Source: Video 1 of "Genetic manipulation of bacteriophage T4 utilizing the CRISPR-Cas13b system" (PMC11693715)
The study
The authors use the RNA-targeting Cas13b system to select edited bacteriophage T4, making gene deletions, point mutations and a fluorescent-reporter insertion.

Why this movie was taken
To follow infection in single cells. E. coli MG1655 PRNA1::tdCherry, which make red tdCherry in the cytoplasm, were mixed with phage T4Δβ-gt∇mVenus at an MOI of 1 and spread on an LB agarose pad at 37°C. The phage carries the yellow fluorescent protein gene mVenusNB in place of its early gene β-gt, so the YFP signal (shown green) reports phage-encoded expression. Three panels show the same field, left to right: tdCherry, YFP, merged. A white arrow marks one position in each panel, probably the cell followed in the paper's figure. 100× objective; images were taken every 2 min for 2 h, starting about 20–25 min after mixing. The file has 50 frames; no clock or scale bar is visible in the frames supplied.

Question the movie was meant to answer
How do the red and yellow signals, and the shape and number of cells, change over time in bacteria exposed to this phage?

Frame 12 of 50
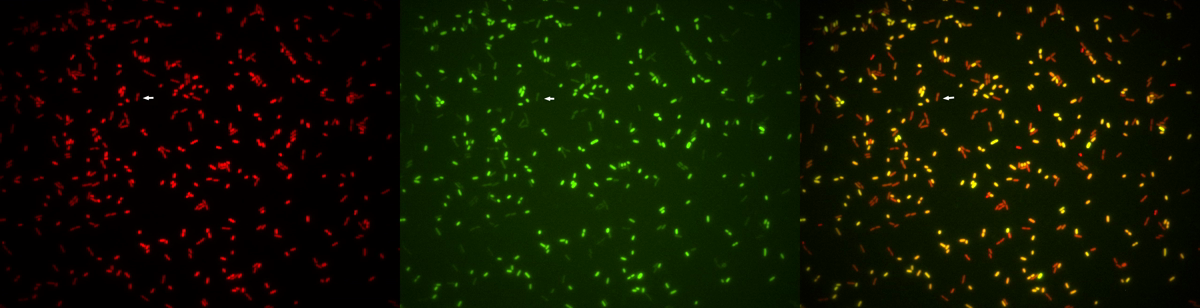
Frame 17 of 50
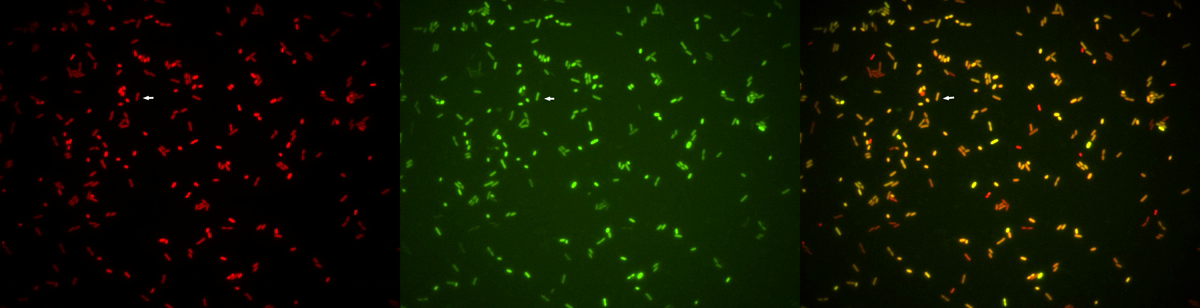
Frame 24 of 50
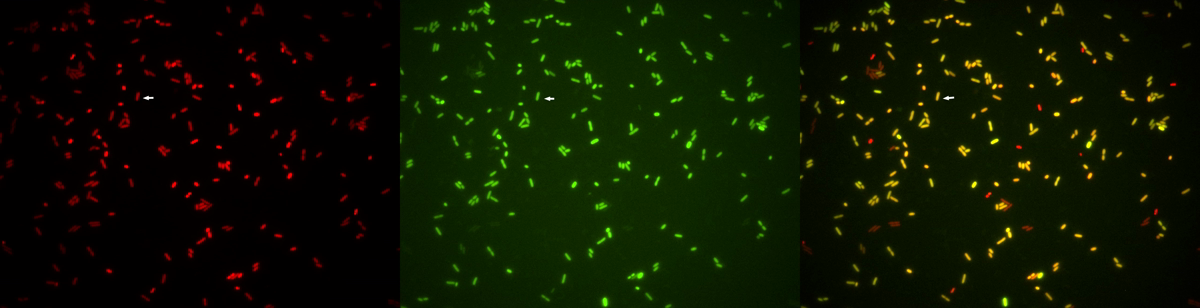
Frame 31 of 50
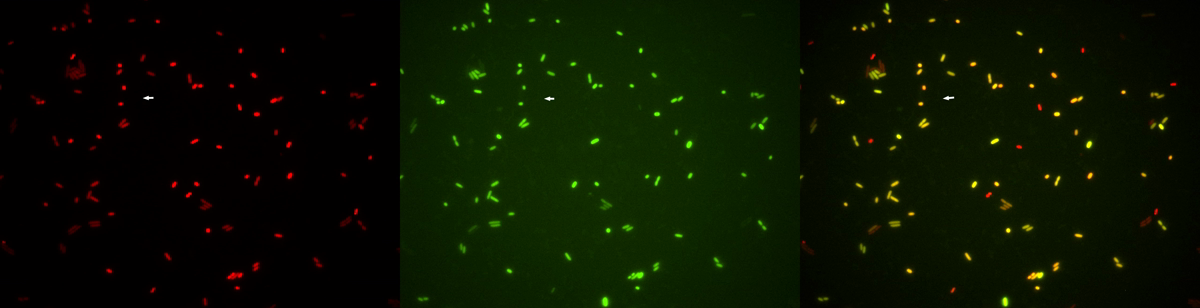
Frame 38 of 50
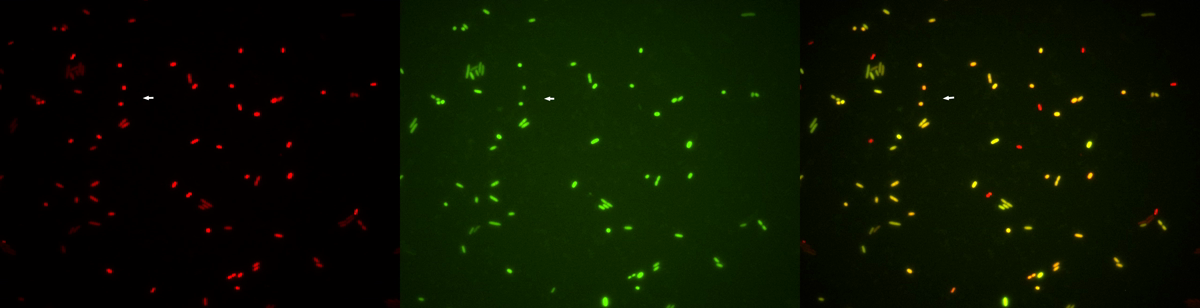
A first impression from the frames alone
Second-round sisters diverge: one appears to burst on time while two touching sisters hold out to the end. Seen: three YFP-poor rods form a triangle by frame 12, turn YFP-positive together around frames 15-17, and one disappears between frames 24 and 26. The other two keep both proteins to frame 50, roughly 70 min after YFP onset. These cells were growing before infection, so long persistence is not limited to compact, possibly stationary, first-round cells. Known: T4 lysis inhibition is triggered when further phage adsorb to an already infected cell. Inference: virions from the bursting sister or earlier neighbours may have superinfected the remaining pair, so one cell's burst could delay its neighbours' lysis. Chance failure of lysis is the main alternative.

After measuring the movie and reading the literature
Touching infected bacteria: some burst, some hold out
In a tight group of four bacteria infected with phage T4 at about the same time, two burst together about 20 minutes after the phage reporter appeared and two were still intact at the end; such late cells are already reported in the paper, and 13 of 22 across the field had no touching neighbour seen to burst on time.

A bacterium infected by phage T4 normally bursts after about 25 minutes. If more T4 particles adsorb meanwhile, the burst can be postponed: lysis inhibition. The first reader saw a touching group in which one cell burst and two persisted, and proposed that the burst delayed its neighbours. No phage adsorption, rI mutant or second field is available, so that cause cannot be tested directly.

What is seen is largely as described. Touching rods below and left of the arrowed cell turn YFP-positive together at frames 16-17. Two keep both proteins to frame 50, about 70 minutes later. But there are four rods, and two vanish together between frames 25 and 26. A bright first-round body between the survivors disappears between frames 11 and 12, a plausible source of infection (inference). Sisterhood is not shown.

Across this field, 22 of 142 second-round units outlasted 40 minutes from YFP onset, 13 to the end. I removed one unit after inspection because its onset was misassigned. None of the 142 lysed between 42 and 56 minutes, suggesting a separate delayed class. With a half-rise onset, however, three segments fall in that window, so its limits are not exact.

The proposed neighbour effect is not supported. Thirteen of the 22 late units had no touching neighbour, among those visible at frame 20, that burst on time. At 22 minutes after onset, 6 of 21 units with a recent touching burst became late, against 16 of 72 without (odds ratio 1.40, interval 0.49-4.18). Burst area around cells did not predict delay, and late fate did not cluster significantly. Against my reading, every touching odds ratio is above 1, reaching 5.75 at 18 minutes on four exposed units. Power against a fivefold effect was 0.28-0.81. A modest local effect therefore remains possible. The method does detect neighbour similarity: touching units share onset time. Here the sisters burst when the survivors were already due to lyse, late for a trigger (inference).

The best explanation is ordinary lysis inhibition in a field flooded with virions, with chance deciding who is caught. Late defects or dying cells remain possible, though late cells express YFP as strongly as others.

The authors already state that some cells lyse only after 90 minutes, citing lysis inhibition, and Figure 3F plots long traces. Abedon's review, which I opened, already predicts inhibition beside lysing cells in microcolonies. What remains is one split group and an inconclusive neighbour test. The finding is mostly ordinary.

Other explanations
A. The sisters' burst at frame 25-26 superinfected the pair. For: contact, persistence afterwards, odds ratios above 1. Against: not significant, late timing, 13 of 22 late units without such a neighbour. About 0.2, as a form of LIN.
B. LIN set by earlier or more distant virions, such as the inner first-round burst at frame 11-12, or by several virions adsorbing at first infection. For: the survivors flank that body. Against: burst area just before or after onset does not predict late fate, and the two rods that burst on time touched the same group. About 0.5.
C. Random variation in lysis time. For: the gap is not wholly empty under a half-rise onset (3 segments). Against: a separated class with lysis resuming at frames 45-50. About 0.12.
D. Defective infection or dying cells that keep fluorescence. Late cells have YFP no lower than early ones at +4, +10 and +16 min (p>0.13, before the correction), against weak infection; a late defect is untested. About 0.15.
E. Tracking or identity error in this group: negligible drift and clear frame-to-frame continuity. About 0.03. It did occur elsewhere: 1 of 23 late calls.

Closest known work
PMC11693715 (source; passages opened): same movie; reports late-lysing cells and attributes them to LIN. Left over: the within-group split and the neighbour test.
PMC6832632 (Abedon 2019 review; passages opened), the nearest for the idea: LIN is mediated by virions from earlier-lysing cells, and bacteria in the same microcolony as a lysing infection are more likely to be secondarily adsorbed and show LIN. Differs: in the passages read this is a model, not single-cell tracking. Left as new: an inconclusive single-field test of it.
PMC11413866 (passages opened): antiholin RI inhibits holin T as the LIN mechanism; molecular, no neighbour imaging in the passages read.
PMC7182436 (abstract opening only): LIN in Vibrio phage ICP1; different system.
No neighbour-resolved single-cell T4 LIN study surfaced in five searches.

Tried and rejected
Landmark tests of touching and 4 px neighbour bursts at 18-26 min, repeated without the miscalled unit and without edge units: 16 tests, none significant. Six loss/onset threshold sets at three landmarks: 18 tests, none significant, all OR above 1. Burst-area exposure at four radii and three windows, including cells lost before frame 20; late-fate clustering; YFP, red and size differences (all non-significant apart from one opposite-direction p=0.046). First-pass segment counts over-split rods, so collinear halves were merged; merging is imperfect and some clumped cells remain split or fused. The touching/near test omits cells lost before frame 20. Late rate by onset shows no clear trend (0.12, 0.23, 0.06). Lysis after frame 50 is censored.

